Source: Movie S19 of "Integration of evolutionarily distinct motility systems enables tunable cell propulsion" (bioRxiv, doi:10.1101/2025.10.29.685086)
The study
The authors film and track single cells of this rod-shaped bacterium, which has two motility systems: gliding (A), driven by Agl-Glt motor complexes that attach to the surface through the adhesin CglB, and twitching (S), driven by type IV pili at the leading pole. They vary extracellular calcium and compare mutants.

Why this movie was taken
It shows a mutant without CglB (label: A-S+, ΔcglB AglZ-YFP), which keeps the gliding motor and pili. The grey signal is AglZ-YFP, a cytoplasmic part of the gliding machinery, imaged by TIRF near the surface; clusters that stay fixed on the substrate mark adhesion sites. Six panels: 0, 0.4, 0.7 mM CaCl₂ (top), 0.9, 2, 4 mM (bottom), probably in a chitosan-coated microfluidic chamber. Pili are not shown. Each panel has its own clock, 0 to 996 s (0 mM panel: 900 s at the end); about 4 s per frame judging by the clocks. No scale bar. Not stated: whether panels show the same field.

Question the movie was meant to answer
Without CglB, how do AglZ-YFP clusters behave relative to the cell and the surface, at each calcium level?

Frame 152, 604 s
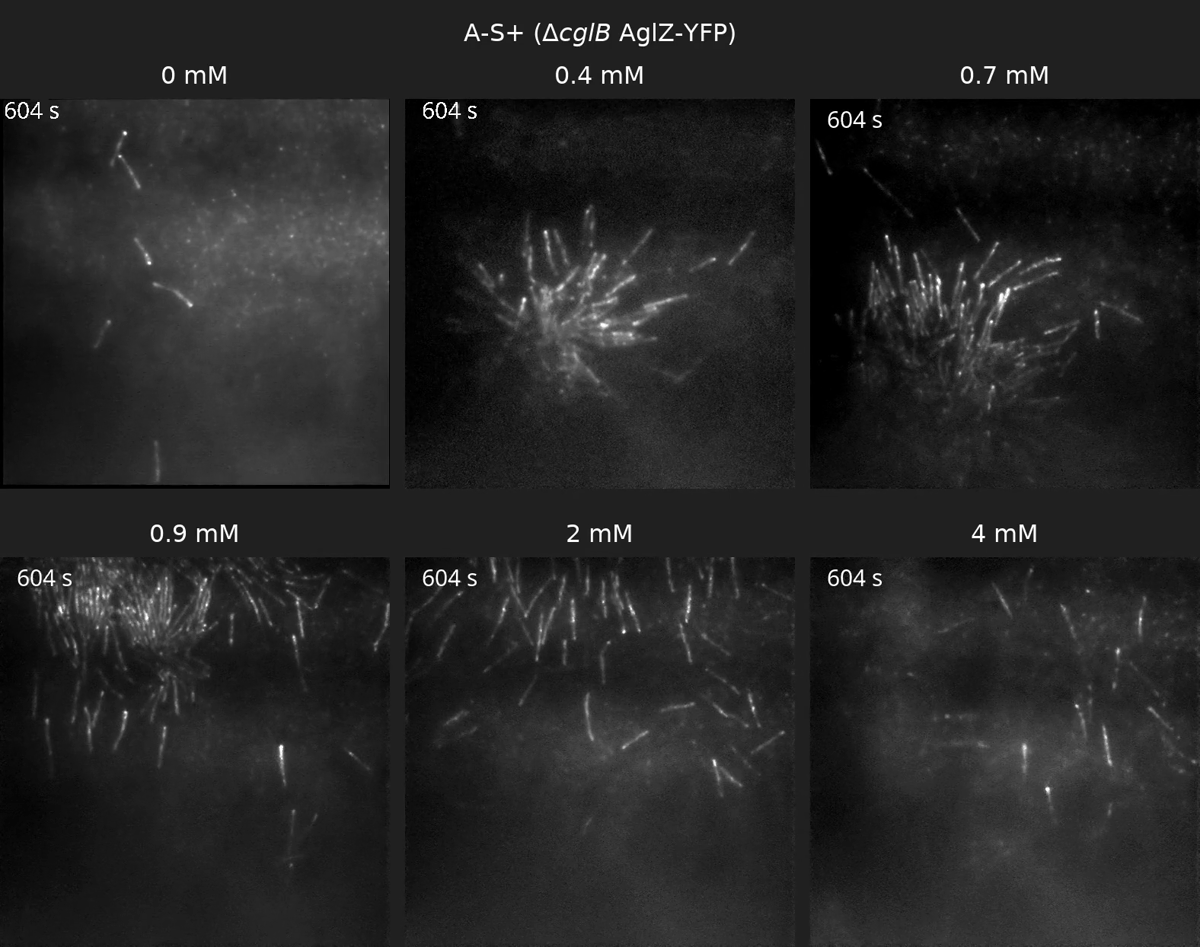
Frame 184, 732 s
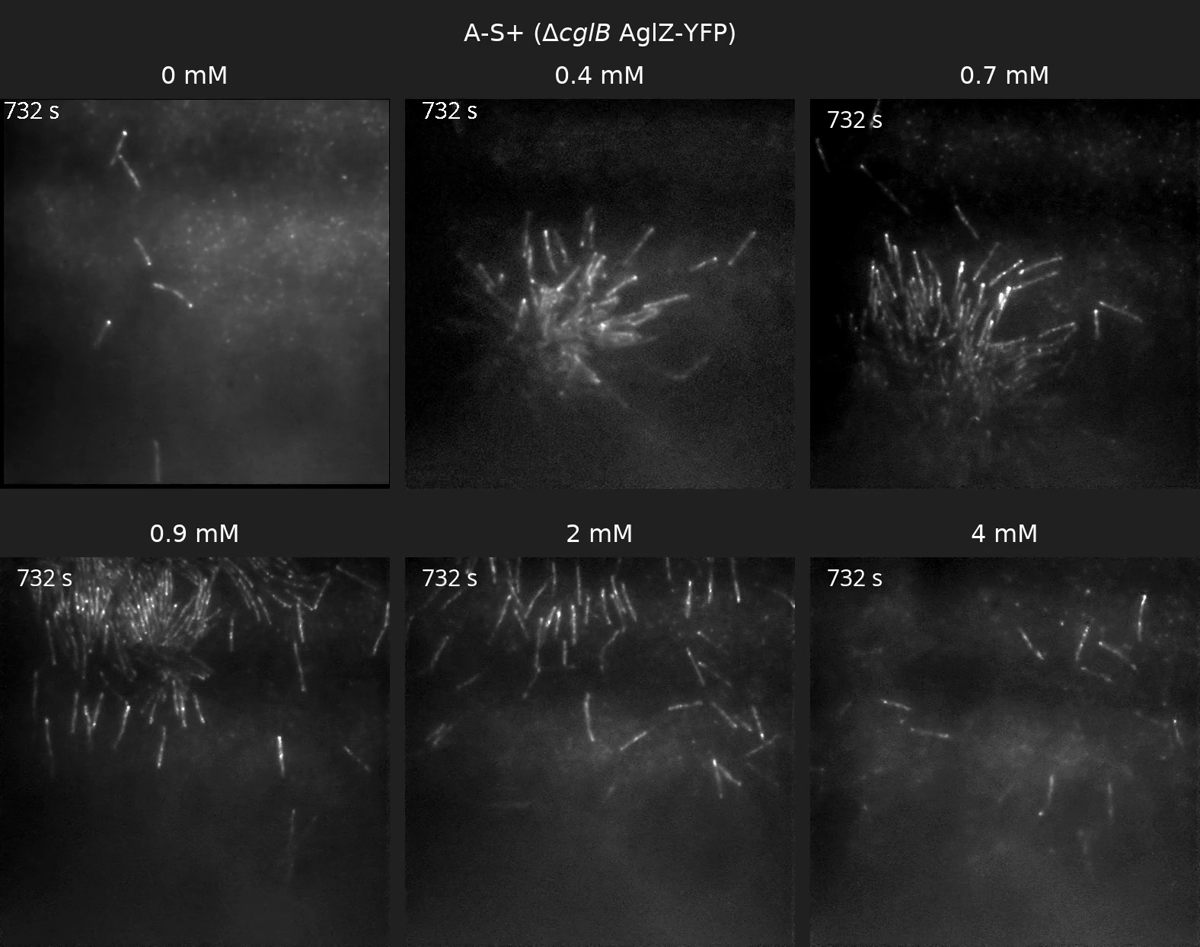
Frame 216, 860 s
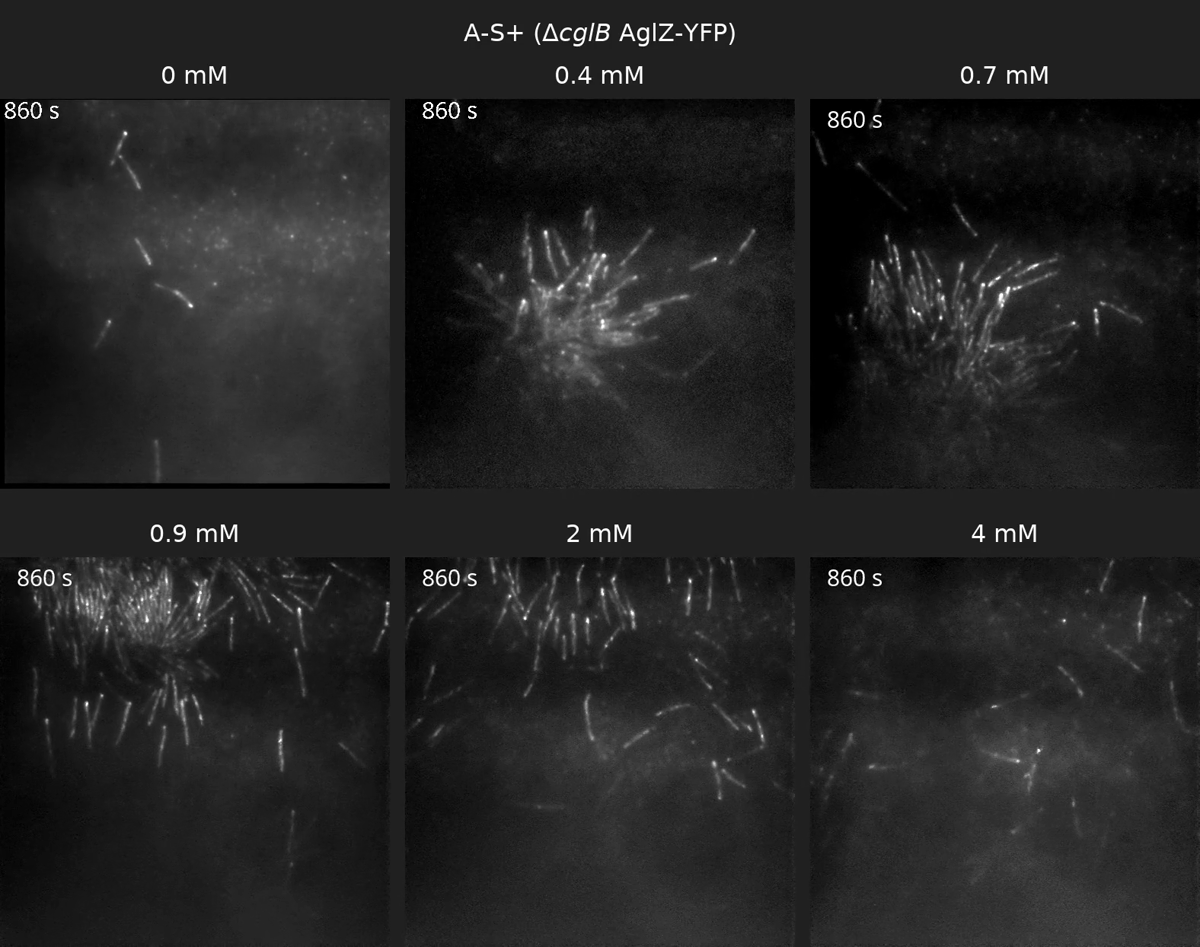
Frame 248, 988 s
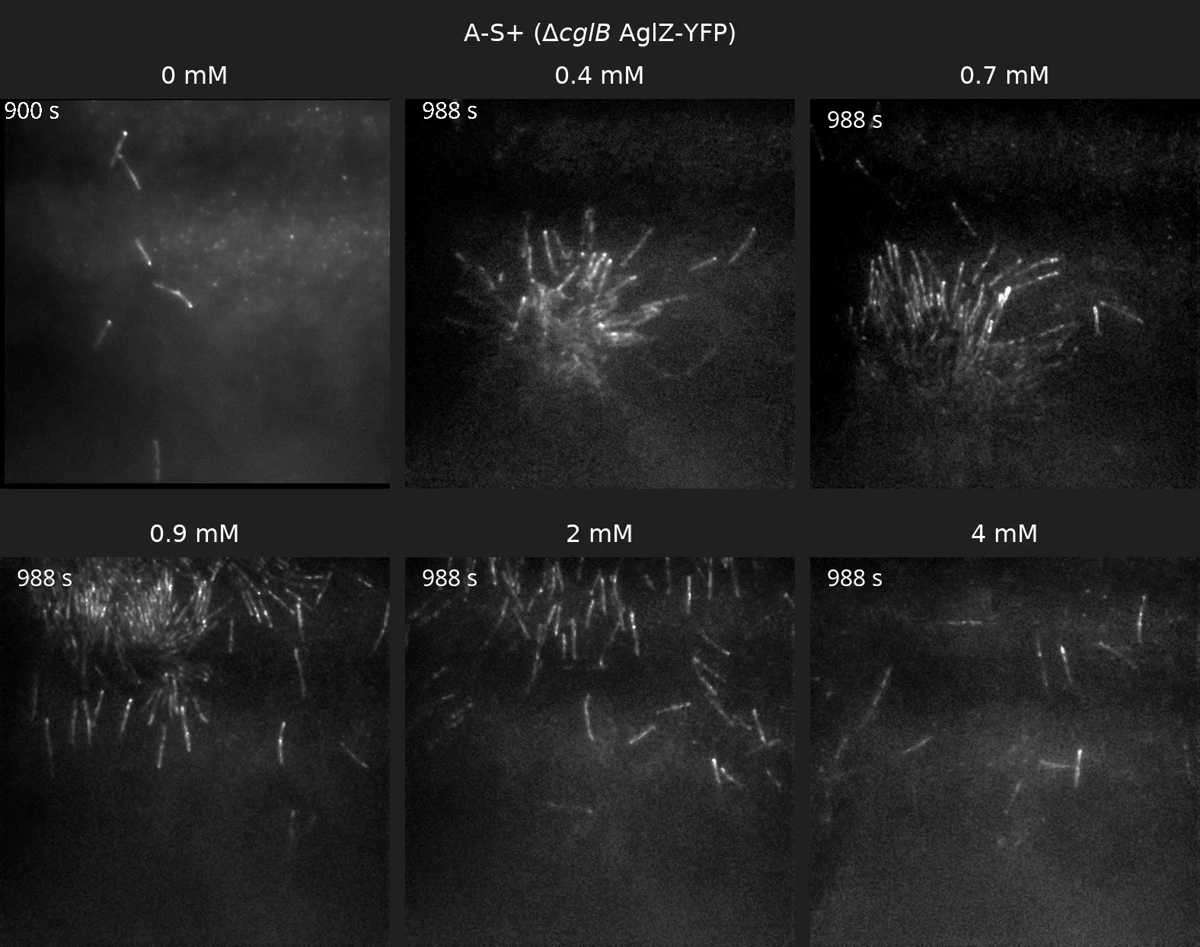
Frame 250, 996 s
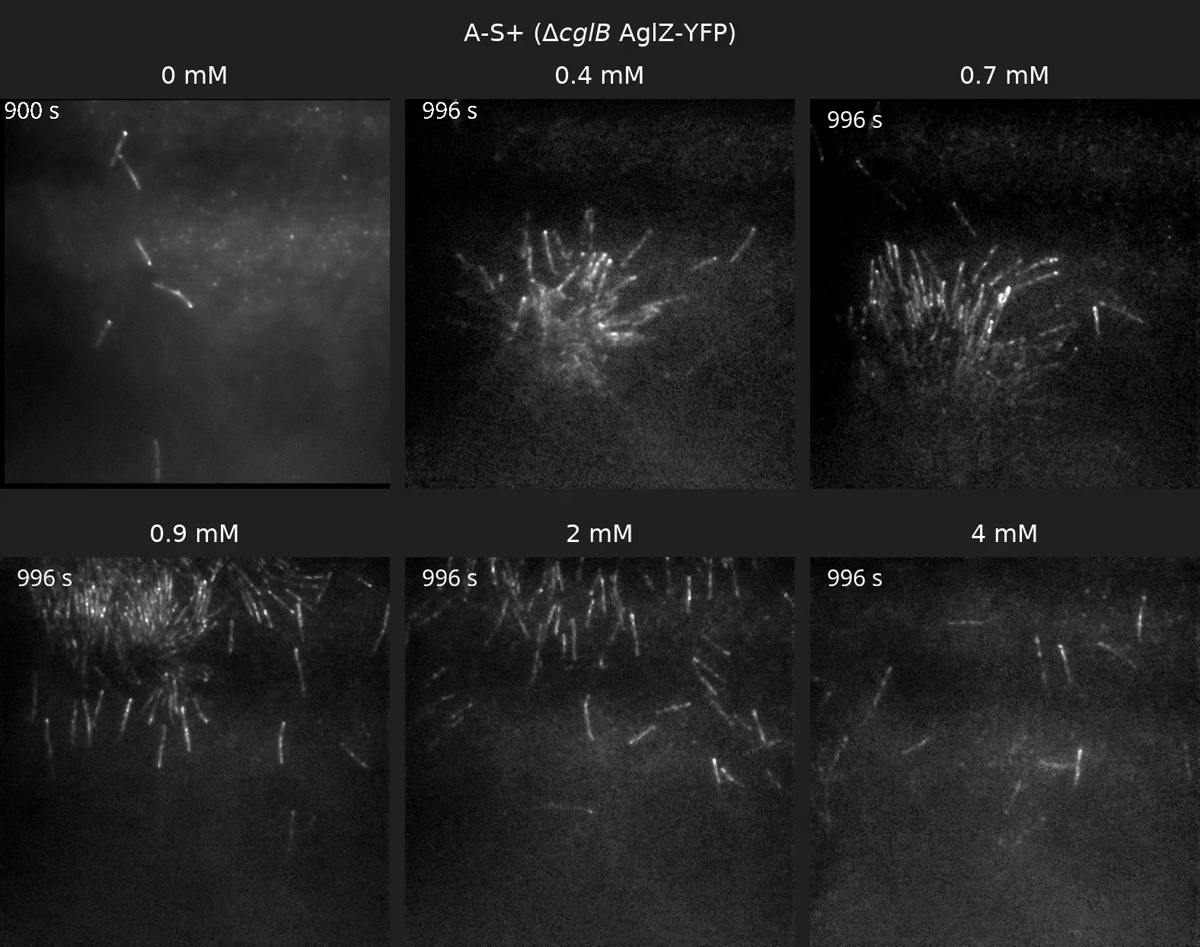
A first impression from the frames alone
Body clusters in cells without CglB can stay nearly fixed on the substrate while the cell travels. Frames: in rods covering a body length in about 80-120 s, clusters slip back relative to the cell and stay near one place on the surface for tens of seconds. Knowledge: CglB is the known adhesin, so fixed clusters are not expected without it. Inference: either a free motor happens to run at the cell's own speed, or a residual, calcium-favoured contact drags on the cluster. Many resting-cell clusters run at a body length per two to four minutes, slower than this slip, which would favour drag. However, the 0 mM straight cell shows runs as fast or faster, so speed matching remains possible.

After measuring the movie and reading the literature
Gliding-motor clusters hold still without their known adhesin
In bacteria lacking the known surface adhesin of the gliding machine, many motor clusters in the fastest cells at high calcium slip backwards at about the cell's own speed and so stay nearly fixed over the surface for some 8-24 seconds or longer, although the paper says this mutant has no static sites; whether they grip the surface is untested.

Myxococcus glides by anchoring motor clusters to the ground through the adhesin CglB. This movie shows cells without CglB, which still have pili. The first reader saw clusters staying near one place on the surface while the cell travelled.

What limits the result comes first. The tests that would show contact (resting cells at 4 mM, a pilA cglB mutant, motor-dead cells in flow, raw stacks) could not be run. All counts are track fragments from one field.

The observation holds for the fastest 4 mM cells. At 1.5-2.8 px per frame, full slip-back is the best of the tested slips at lags of 8-32 s. Static beats co-moving in 20 of 22 tracks at 12 s and 9 of 14 at 24 s, but in only 4 of 9 at 32 s and 1 of 3 at 40 s. By direct tracking, 22 of 76 clusters in 12 of 28 cell tracks stayed within 4 px while the cell advanced at least 12 px, for a median of 34 s. Of 60 clusters in moving cells, 57% moved at under 0.3 of cell speed and 23% moved with the cell.

Slower 4 mM cells do not show it clearly: 15 of 19 tracks favour static at 8 s, 9 of 18 at 12 s, 7 of 16 at 16 s. The requested plot of slip against cell speed gives a slope of 1.03 (0.80-1.20; simulated free motors 0.00), but the fast bin carries it; at cell speeds of 0.81 and 1.28 the median slip is only 0.30. A test at 24-28 s found no slip. The 2 mM panel repeats it in part.

Artefacts explain it poorly. Fixed ripple is about 2% against clusters 91% above the body, and revisited spots lose their correlation after two minutes. Denoising may help short lags. Cells with CglB at 4 mM are mixed: 41% of clusters near-static, but no full slip-back peak.

The cause cannot be told. Resting cells at 0-2 mM mostly run slower (0.5-0.7 px per frame) than the slip in fast cells (2.30), which favours contact or drag over a constant-speed motor. A motor that speeds up in fast cells remains possible. Favouring by calcium is not supported.

The paper states 'without any static adhesions' for this strain, from single kymographs, with no static count for it. The nearest paper opened, PMC11444678, treats static clusters as adhesin-bound. What is left as new is the description. The 2023 CglB paper was not read and could hold it already.

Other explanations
1. Free motor that runs faster in faster or high-calcium cells, without contact: about 0.28. For: a slope cannot exclude it; no resting cells at 4 mM. Against: needs the ratio to sit at 1.0 in the fast bin.
2. Free motor at one speed that happens to match: about 0.12. For: middle-bin slip is flat (0.30 and 0.30); at 0.8-1.5 px/frame static beats a 0.6 px/frame motor only 12/19 at 8 s and 10/18 at 12 s; some resting windows reach 1.9 px/frame. Against: in fast cells that model loses in 19/22 and 20/22 tracks at 8 and 12 s.
3. Lab-fixed optical pattern or denoiser smear: about 0.10. For: the paper denoises these stacks and first and last frames are noisier, so short lags may be helped; raw data not available here. Against: fixed ripple 2.4% against clusters 91% above body median; revisit correlation falls from 0.67 at 12 s to 0.09 at 120 s (0.17 at 160 s, then negative); CglB+ 4 mM cells, shown in the same way, give no full slip-back peak.
4. Strain or label mix-up, or residual CglB: about 0.05. Against: running clusters in resting cells of this strain.
5. Other: about 0.03. Propulsion through a CglB-independent grip, rather than drag, is a form of the contact reading and cannot be separated from it.

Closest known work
Nearest opened: PMC11444678 (passages). Same: clusters static on the substrate are the engaged state, adhering through an outer-membrane adhesin (it cites Islam 2023). Differs: agmT mutant, CglB present, no cells towed past clusters. PMC9120999 (passages): stationary motors engaged, running ones up to about 2 um/s and not engaged; CglB present. PMC3858216 (passages): Agl moves spore-surface cargo at 0.1-0.3 um/min; no adhesin test. PMC4014417 (not opened; abstract opening only): elastic motor-substrate coupling. Islam et al. 2023 (Sci Adv), the direct CglB paper and the likeliest place for a prior report, was not found by the search and NOT read. Left as new: near-static AglZ clusters in fast-moving delta-cglB cells, a description, not a mechanism. Five searches found no such report.

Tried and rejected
24-28 s peak-picking: no slip found; kept as evidence against long holds, though it lacked a positive control. First resting-speed estimate of 0.1-0.2 px/frame rejected: body-fixed pattern dominates; after subtraction 0.5-0.7, which weakens the first reader's 'resting clusters are slower' point at moderate cell speeds. Pooled signed slope -0.75 rejected as inflated by direction; the within-cell signed slope of -0.76 shares that weakness, since synthetic free motors gave -0.14 and -0.47. Fixed illumination pattern tested, not supported. S17 0.4 mM not analysed; S16 4 mM gave 2 cluster tracks.

